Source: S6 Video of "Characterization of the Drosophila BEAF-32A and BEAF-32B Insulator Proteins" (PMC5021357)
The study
The authors characterise BEAF-32A and BEAF-32B, two Drosophila DNA-binding insulator proteins made from one gene. They map how BEAF proteins interact, test which parts are needed in flies, and film fluorescently tagged versions in living embryos.

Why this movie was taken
It lets tagged 32A be compared directly with labelled chromosomes in the same embryo. A living syncytial Drosophila embryo (nuclei divide rapidly before cellularization) carries two transgenes: 32A-EGFP, expressed from endogenous BEAF sequences, and histone H2Av-mRFP, which marks chromosomes. The two panels show the same field: left, green, 32A-EGFP; right, red, H2Av-mRFP. The green signal is dim and noisy. Imaged on a confocal microscope with a 40x oil lens, averaging four scans per frame. There are 38 frames; the printed clock runs from 00 to 1110, with no unit shown. It fits seconds, with 30 s between frames (about 18.5 min). No scale bar is given.

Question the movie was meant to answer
Where is 32A relative to the chromosomes at each stage of the nuclear division cycle, and does its distribution change?

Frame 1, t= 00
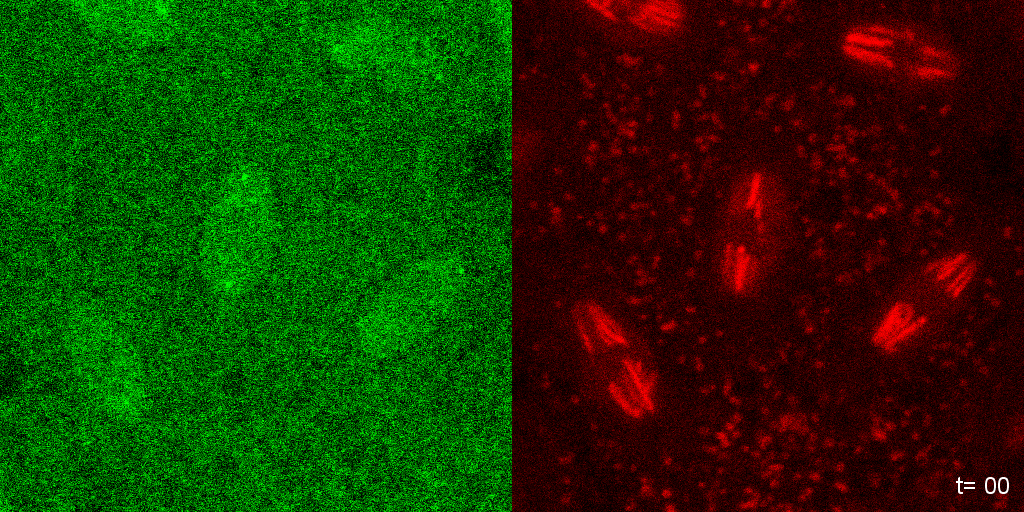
This syncytial embryo has nuclei sharing one cytoplasm without membranes between them, so maternally supplied cell-cycle regulators drive them through rapid, near-synchronous S and M phases with almost no gap phases. H2Av-mRFP, a histone variant built into nucleosomes, reports the chromosomes. 32A-EGFP reports an insulator protein that binds specific DNA sites and is thought to help partition chromatin into domains. The experiment asks whether 32A stays on chromosomes as they condense and segregate, or leaves and must rebind when nuclei re-form.

The nuclei are now in anaphase: in each spindle, two sets of sister chromatids have parted, their arms trailing along the spindle axis as kinetochores lead toward the poles. All the visible spindles are at about this stage, as expected from a shared cytoplasm. 32A-EGFP is enriched across each whole spindle region, including between the chromatid sets. Most of it therefore seems unbound, probably retained in the spindle area, perhaps by the membranes that surround fly syncytial spindles. It is modestly higher over the chromatids than between them, without resolving arms, so a bound minority is possible. Small bright 32A spots also sit at the leading, poleward ends of several chromatid sets, near the centromeres but also near the centrosomes. The H2Av puncta between spindles are probably histone stored on lipid droplets, known from other work to hold maternal H2Av (PMC6089599), though yolk autofluorescence could contribute.

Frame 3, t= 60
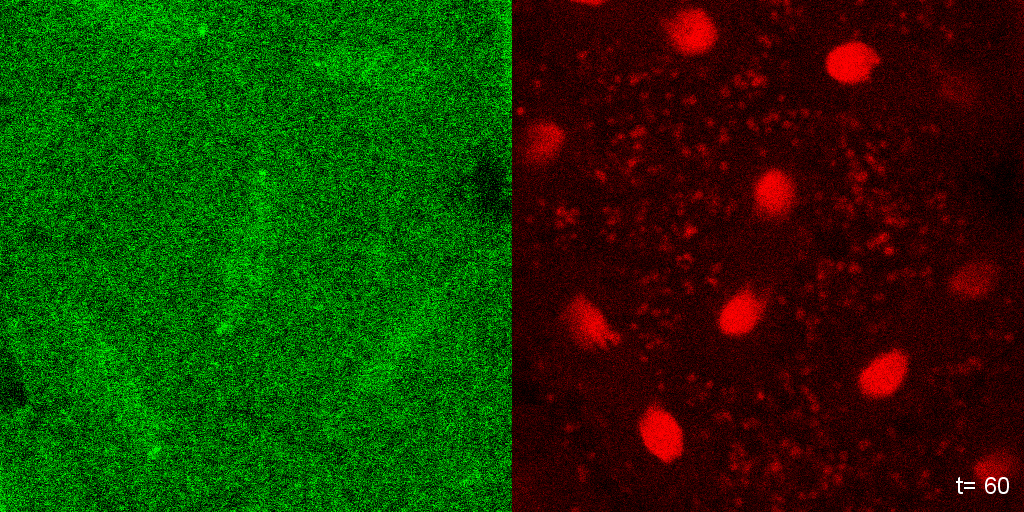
The nuclei pass from anaphase into telophase within about a minute, as falling Cdk1 activity probably lets motors slide midzone microtubules apart (anaphase B) and mitotic phosphorylation reverse. Sister sets move to about 1.8 times their earlier separation, most of it in the first 30 s. Their trailing arms first shorten and bunch, then merge into smooth ovals of H2Av as each set gathers into one daughter nucleus, probably with nuclear envelope re-forming around it.

The bulk of 32A does not collapse with the chromatin: its signal narrows into a faint streak along the elongating spindle, spanning the gap between daughters and about as strong there as over the H2Av ovals. Most 32A thus probably remains unbound in the spindle remnant. The small 32A spots travel with the chromatid sets and sharpen at 30 and 60. They lie just inside the leading H2Av edge, where centromeres go first, rather than clearly beyond it. This favours a small fraction bound near the centromeres, though blur could still place a nearby centrosome there.

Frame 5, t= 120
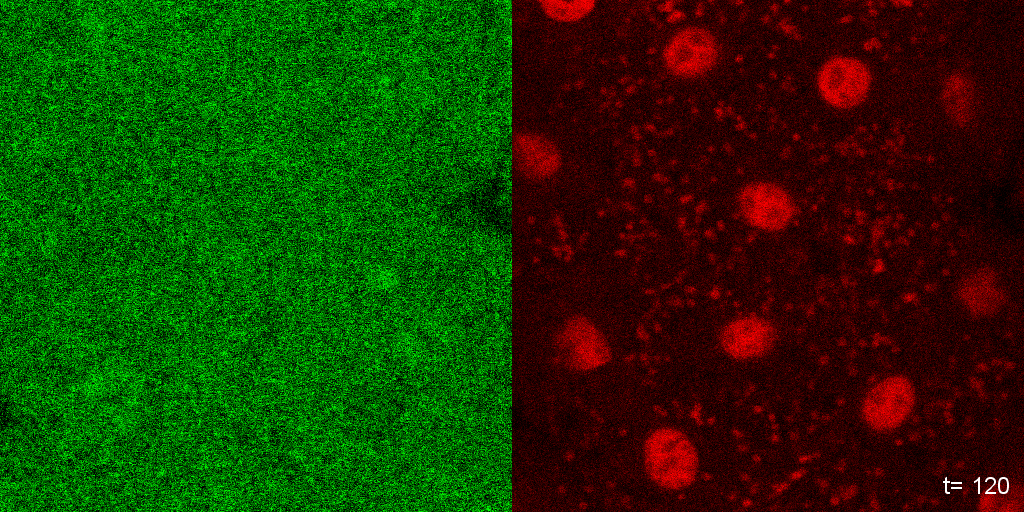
The daughter nuclei enter the next interphase: with mitotic kinases off, chromosomes decondense and the re-formed envelopes probably begin importing protein and water, so the nuclei swell. H2Av shows the compact ovals becoming larger, rounder and less intense within a minute, consistent with the same histone spreading through more volume. Dark gaps open inside several nuclei, visible in some by 90, probably chromatin-poor nucleoplasm between unfolding chromosomes. In these cycles S phase is known to start almost immediately, but H2Av does not report replication.

32A disperses as the spindles disassemble. Its streaks fade by 90 and are nearly gone by 120, apart from faint patches, one between two sister nuclei and perhaps a midzone remnant. The poleward spots persist at some daughters at 90, then are mostly lost. The daughters themselves begin with a little extra 32A: at 90 it averages about 1.2 times the surrounding cytoplasm over the H2Av masses, and at 120 it is about equal. The new nuclei therefore seem to enclose some 32A, either still bound to chromatin or trapped from the spindle region, and then dilute or lose it as they swell. Chromatin decondensation brings no lasting accumulation.

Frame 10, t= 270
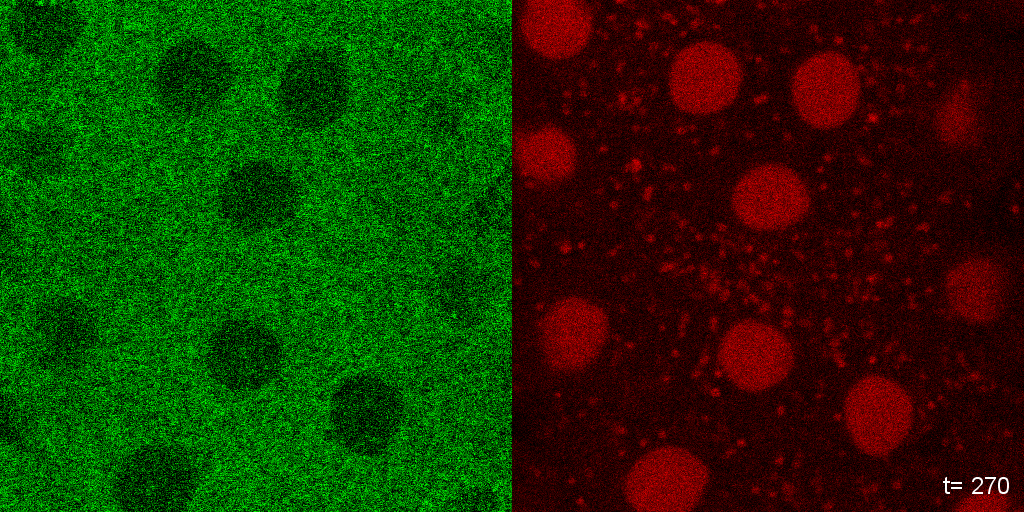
The interphase nuclei keep swelling, probably by importing protein and water through pores in their re-formed envelopes, while the chromosomes finish unfolding and presumably replicate. Their diameters grow about 1.4-fold, roughly a threefold volume increase if they are spherical. H2Av becomes nearly uniform by 180 as the chromatin-poor gaps fill in, and dims by only about a third, much less than threefold dilution alone would give. The nuclei therefore probably gain H2Av as they grow, as shown in other syncytial embryos, where it is imported steadily through interphase (PMC6089599).

32A does not join the decondensed chromatin. It drops below cytoplasm in most nuclei at 150, when the voids are still faint; they match most in-focus nuclei clearly by 180, then widen and deepen to 270. The nuclei therefore seem to take in other material while 32A stays mostly cytoplasmic, so any 32A they enclosed is diluted and DNA being open is not enough to recruit more. Slow import, cytoplasmic retention or active export could each explain this. Two cautions apply: larger nuclei receive less blur from surrounding cytoplasm, which would deepen the contrast, and yolk autofluorescence may supply part of the cytoplasmic signal. A small bound fraction could still be hidden in the noise.

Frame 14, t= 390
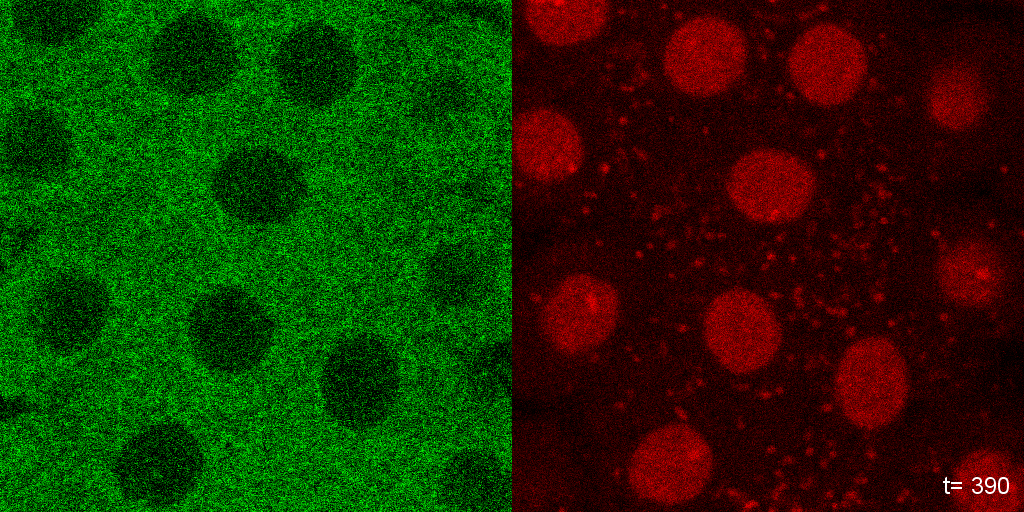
The nuclei are still in interphase and still growing, but more slowly: the best-focused ones widen by about a tenth, against 1.4-fold over the previous interval. H2Av does not obviously dim as they enlarge, so the nuclei may be importing new histone to package replicating DNA, although small focus changes could mask dilution. The chromatin remains mostly even, with no chromosome threads showing that condensation has begun. From about 300–330, two nuclei show a brighter H2Av focus that persists to 390. These could be clustered pericentromeric heterochromatin, which in fly embryos gathers near the apical side of nuclei, or a lipid-droplet punctum lying over them.

32A still does not accumulate on chromatin, including at those foci; its nuclear voids become wider and better defined. If H2Av is indeed entering, the nuclei are import-competent, so 32A itself is probably imported poorly, held in the cytoplasm or exported.

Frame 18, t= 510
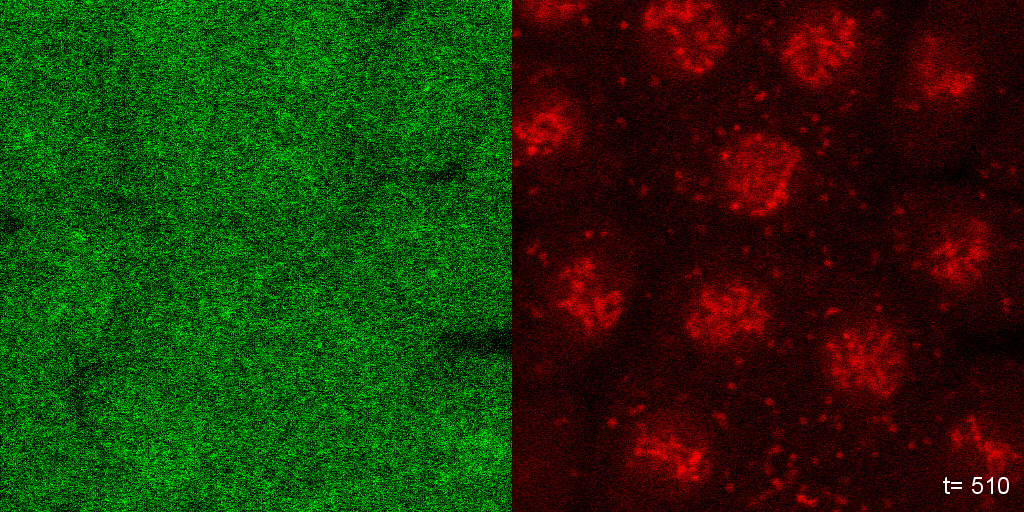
The nuclei leave interphase and enter mitosis, presumably as Cdk1 activity rises and condensin packs the replicated chromosomes. H2Av turns patchy in some nuclei near the field's edge by 420–450, becomes thread-like in nearly all by 480, and by 510 shows thick, separate strands in masses that have lost their smooth outline. The apparent lead of those edge nuclei may partly reflect focus near their surface, since fly chromosomes are known to condense first at the envelope. The brighter foci noted earlier occur in such nuclei, so they could include early-condensing chromatin.

32A stays excluded through most of this condensation. By 480 its voids have become slightly shallower in every nucleus tracked, and by 510 they have gone everywhere, with 32A already just above cytoplasm over the chromatin masses. So sudden a change fits the envelope becoming permeable, as fly syncytial envelopes do near the spindle poles, letting 32A diffuse in. The envelope, not a lack of 32A, thus probably kept it out, and much of the cytoplasmic signal must be mobile, which weakens the yolk-autofluorescence caution. 32A does not yet clearly trace the strands, so access has not produced detectable binding along them.

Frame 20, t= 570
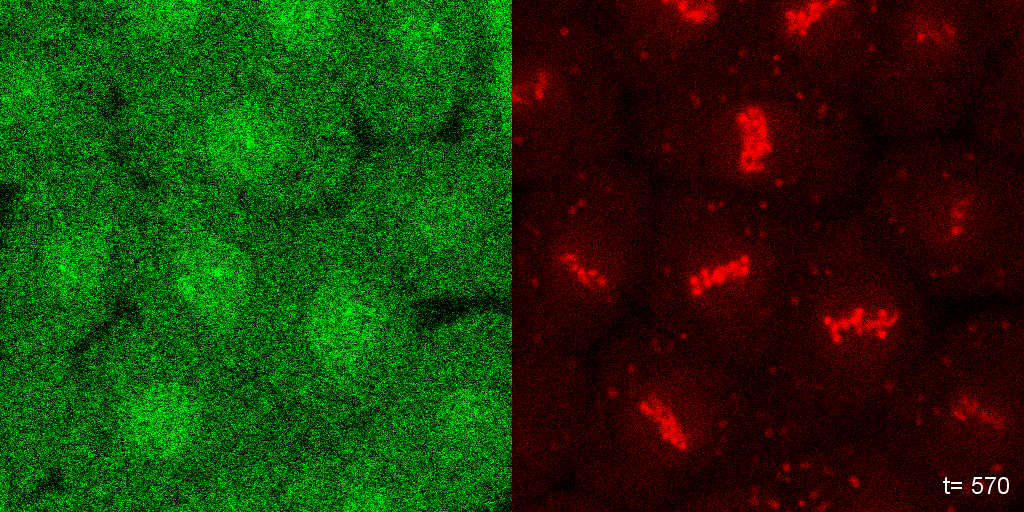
The nuclei go through prometaphase to metaphase within a minute, as spindle microtubules probably capture kinetochores and balance the chromosomes between the poles. H2Av strands collapse into ragged bands by 540 and compact, mostly edge-on plates by 570, so these spindles lie roughly parallel to the embryo surface. Dark seams sharpen between spindles in both channels by 570, probably the metaphase furrows known to keep neighbouring spindles apart.

32A rises clearly above cytoplasm, to about 1.5-fold at the centre of each spindle region by 540. Diffusion through a leaky envelope cannot explain such an excess, so 32A is probably retained by weak binding, or favoured there because spindle membranes exclude yolk and organelles. Other nuclear proteins and free tubulin concentrate in the same region in these embryos, attributed to a spindle matrix (PMC6261614), so this need not be chromosome binding. The enriched zone is much wider than the plate, so most 32A still seems unbound. From 540, however, small bright 32A spots lie on the chromosomes, and by 570 on several plates, midway between the poles and away from where centrosomes should be. They probably mark a fraction bound at particular chromosomal sites, which makes the chromosomal reading of the earlier poleward spots more plausible, though noise remains a limit.

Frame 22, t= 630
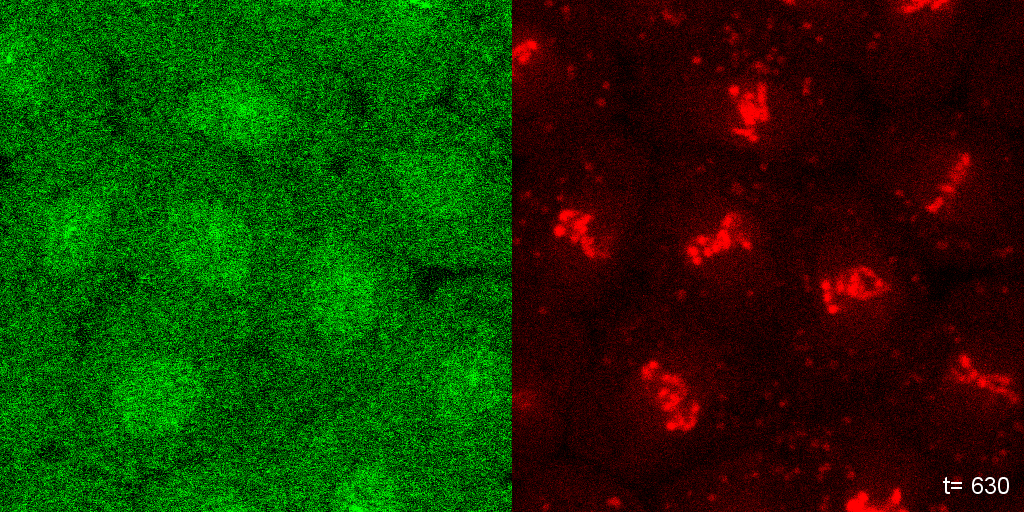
The nuclei stay in metaphase, probably while the spindle checkpoint confirms kinetochore attachment and microtubule forces hold the chromosomes at the midzone. H2Av still forms one plate per spindle, with no clearly separated sister sets. By 630 several plates look broader and looser, with short arms and a loop resolved. This could reflect chromosome oscillation or the first loosening before anaphase, but a focus change is a strong alternative: fainter plates sharpen, more puncta appear and the furrow seams weaken in the same frame.

32A stays enriched throughout each spindle region, and in at least one spindle the zone now tapers along the spindle axis, well beyond the plate. The bulk therefore still appears unbound. Discrete 32A spots recur on at least three plates at 600, one plate carrying two. By 630 some of these fade as the focus changes, but spots remain on at least two plates, including one plate followed since 570. Such persistence within the H2Av outline, between the poles, favours a small fraction bound at a few chromosomal sites over noise or centrosomes.

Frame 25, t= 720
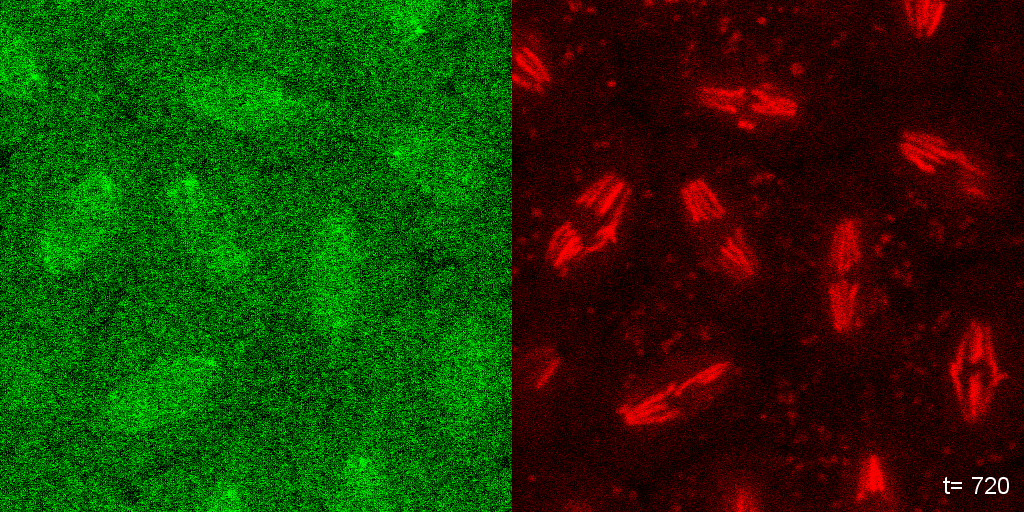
All the visible spindles enter anaphase almost together, presumably as APC/C destroys securin and cyclin B in the shared cytoplasm and separase cuts the cohesin joining sisters. H2Av still forms plates at 660. By 690 many are broader, with arms drawn parallel to the spindle axis, and by 720 they have become two sets of trailing arms. A few long arms still reach across the midzone, probably the last to clear it. Anaphase to anaphase takes about 12 min if the clock is in seconds, which fits a late syncytial cycle.

Most 32A still fills the spindle region, whose enriched zone lengthens as the sisters part, so the bulk remains apparently unbound. The brighter 32A spots leave the middle of the spindle: still on some plates at 660, they appear at the poleward ends of several chromatid sets by 720, as at 00. That is how a chromosomal site near the centromere should move, whereas centrosomes are already at the poles in metaphase. In a companion movie of 32A-EGFP alone, spots likewise sit mid-spindle in metaphase, then separate to opposite ends within about a minute. A small fraction carried near centromeres is therefore the better explanation, although individual spots cannot be followed through every frame here.

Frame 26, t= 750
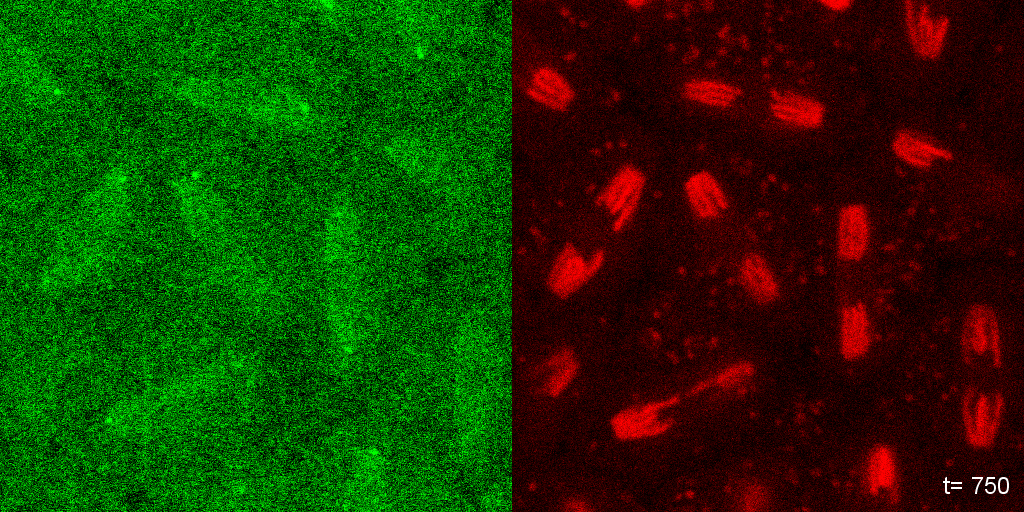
The chromatids move through anaphase as kinetochores keep drawing them poleward and the spindle midzone probably pushes the poles apart. The best-framed H2Av sets end about 1.6 times farther apart in one 30 s step, and their separate arms bunch into compact blocks. The arms that spanned the midzone at 720 have mostly been pulled in, but a few still trail. In one spindle they nearly bridge the two sets, probably long arms yet to clear rather than failed segregation.

The bulk of 32A again narrows into a long zone spanning the gap between sisters, as after the first anaphase, so it still behaves largely as unbound protein in the spindle region. It is somewhat higher over the chromatid blocks than at the midzone, as it was at 00, which leaves room for weak binding along chromosomes. The poleward 32A spots are now sharper and accompany many sets, usually one per set. They lie just inside the leading H2Av edge rather than beyond it, where a centrosome would be expected. This strengthens the case for a small 32A fraction carried near centromeres, though which sequences it holds cannot be told here.

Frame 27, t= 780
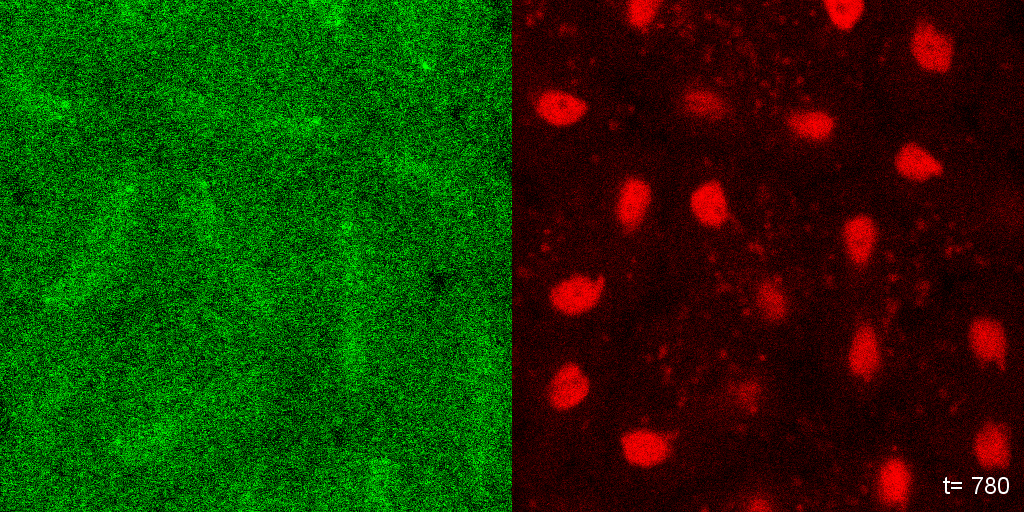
The nuclei enter telophase, probably as falling Cdk1 activity and phosphatases reverse mitotic phosphorylation and chromosome arms are drawn together for envelope re-formation. Within 30 s the parallel H2Av arms merge into smooth ovals, while sister sets separate only about 1.1–1.25 times further, against 1.6-fold before. Their poleward edges advance even less, so poleward travel is slowing and much of the change is trailing arms being gathered in. The spindle that was nearly bridged now has a compact daughter with only a short stub, which supports late-clearing arms, although its sister has blurred out of focus.

32A again forms narrow streaks between several daughters, repeating the first telophase, so much of it still appears unbound in the spindle remnant. It is not confined there: nearly all H2Av ovals carry more 32A than the cytoplasm around them, and slightly more than the streaks. The daughters therefore take some 32A with them, bound to chromatin or trapped as envelopes close. The poleward spots are fainter but remain at the poleward edge of, or just inside, several ovals. They keep moving with the chromatin, as a centromere-proximal fraction should.

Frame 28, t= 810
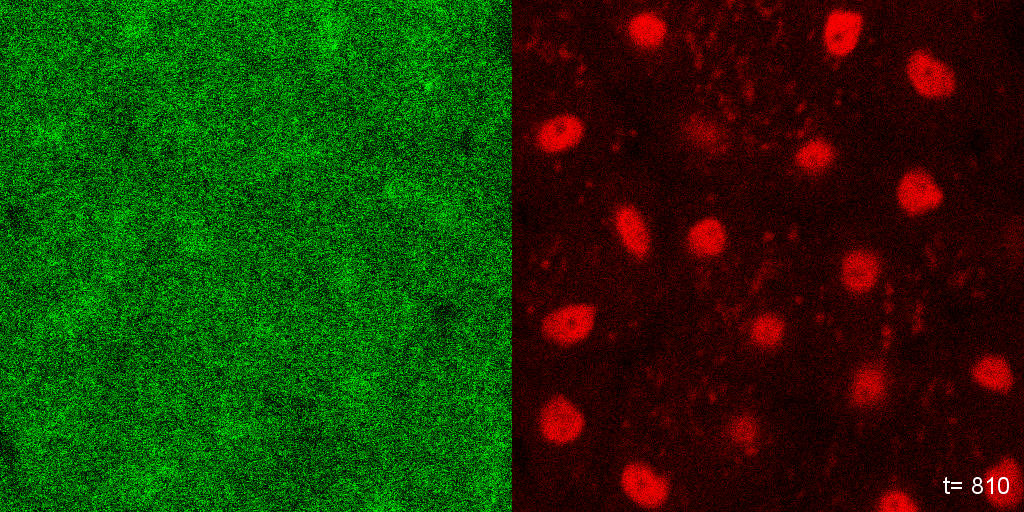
The daughter nuclei pass from telophase into the next interphase as chromosome arms finish drawing in and the chromatin begins to loosen, probably inside re-forming envelopes. H2Av ovals become rounder, the stubs facing the former midzone shorten or disappear, and several masses dim slightly and show small central gaps, as after the first division. Growth is still slight, so rounding precedes most swelling. All nuclei shift together by more than half a nuclear width, and a dark feature in the 32A panel moves with them. This is probably the cortical flow known to follow syncytial mitoses, or drift of the embryo.

32A loses most of its long streaks within 30 s, as expected if spindle disassembly frees it. What remains coincides largely with the daughter nuclei: 32A over their H2Av averages about 1.2–1.3 times the surrounding cytoplasm, in nearly every nucleus, and a poleward spot still marks a few. The young nuclei therefore hold a little 32A just as their envelopes should be closing, as at 90 in the first cycle. It could be weakly bound to chromatin or briefly trapped spindle-region protein; the noise prevents a choice. Most 32A is now dispersed, with no nuclear exclusion yet.

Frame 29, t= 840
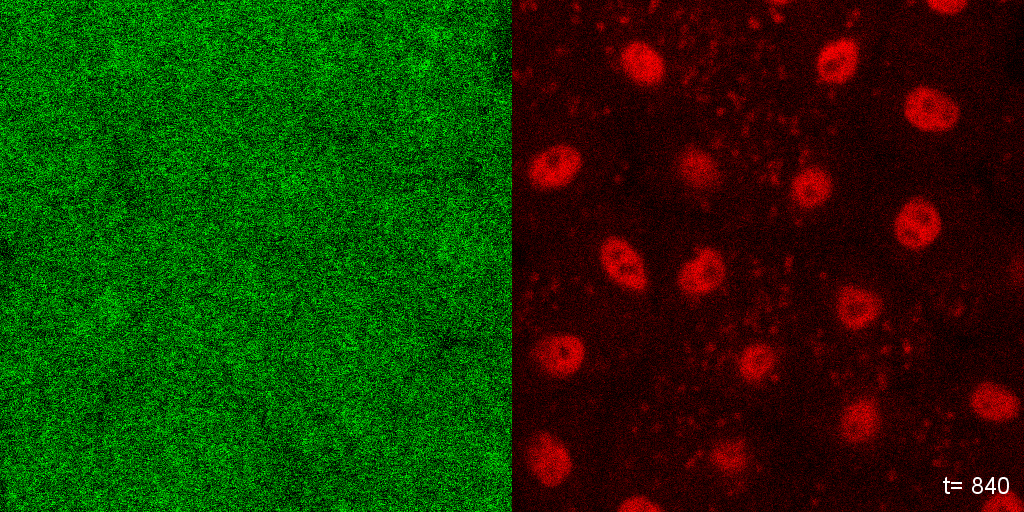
The daughter nuclei begin decondensing in earnest, as mitotic phosphorylation is reversed and import probably starts to swell them. H2Av dims modestly in most nuclei, and the small gaps of 810 become distinct chromatin-poor holes in nearly all the in-focus ones, repeating the state at 120. Swelling is uneven: one narrow oval widens about 1.4-fold across its short axis but barely lengthens, whereas others grow only slightly. Some nuclei are therefore probably rounding out from the flattened shape left by anaphase. One nucleus has a notch, perhaps where chromosomes have not yet fully merged into one mass. All nuclei move together by most of a nuclear width, so the cortical flow or embryo drift continues.

32A becomes nearly uniform to the eye as the signal over daughter nuclei fades. A small excess persists, about a tenth above the surrounding cytoplasm and present in nearly every nucleus, roughly half of that at 810. Its fall as the nuclei swell fits dilution or release of enclosed 32A and argues against a substantial, stably retained nuclear pool. No nuclear voids have appeared.

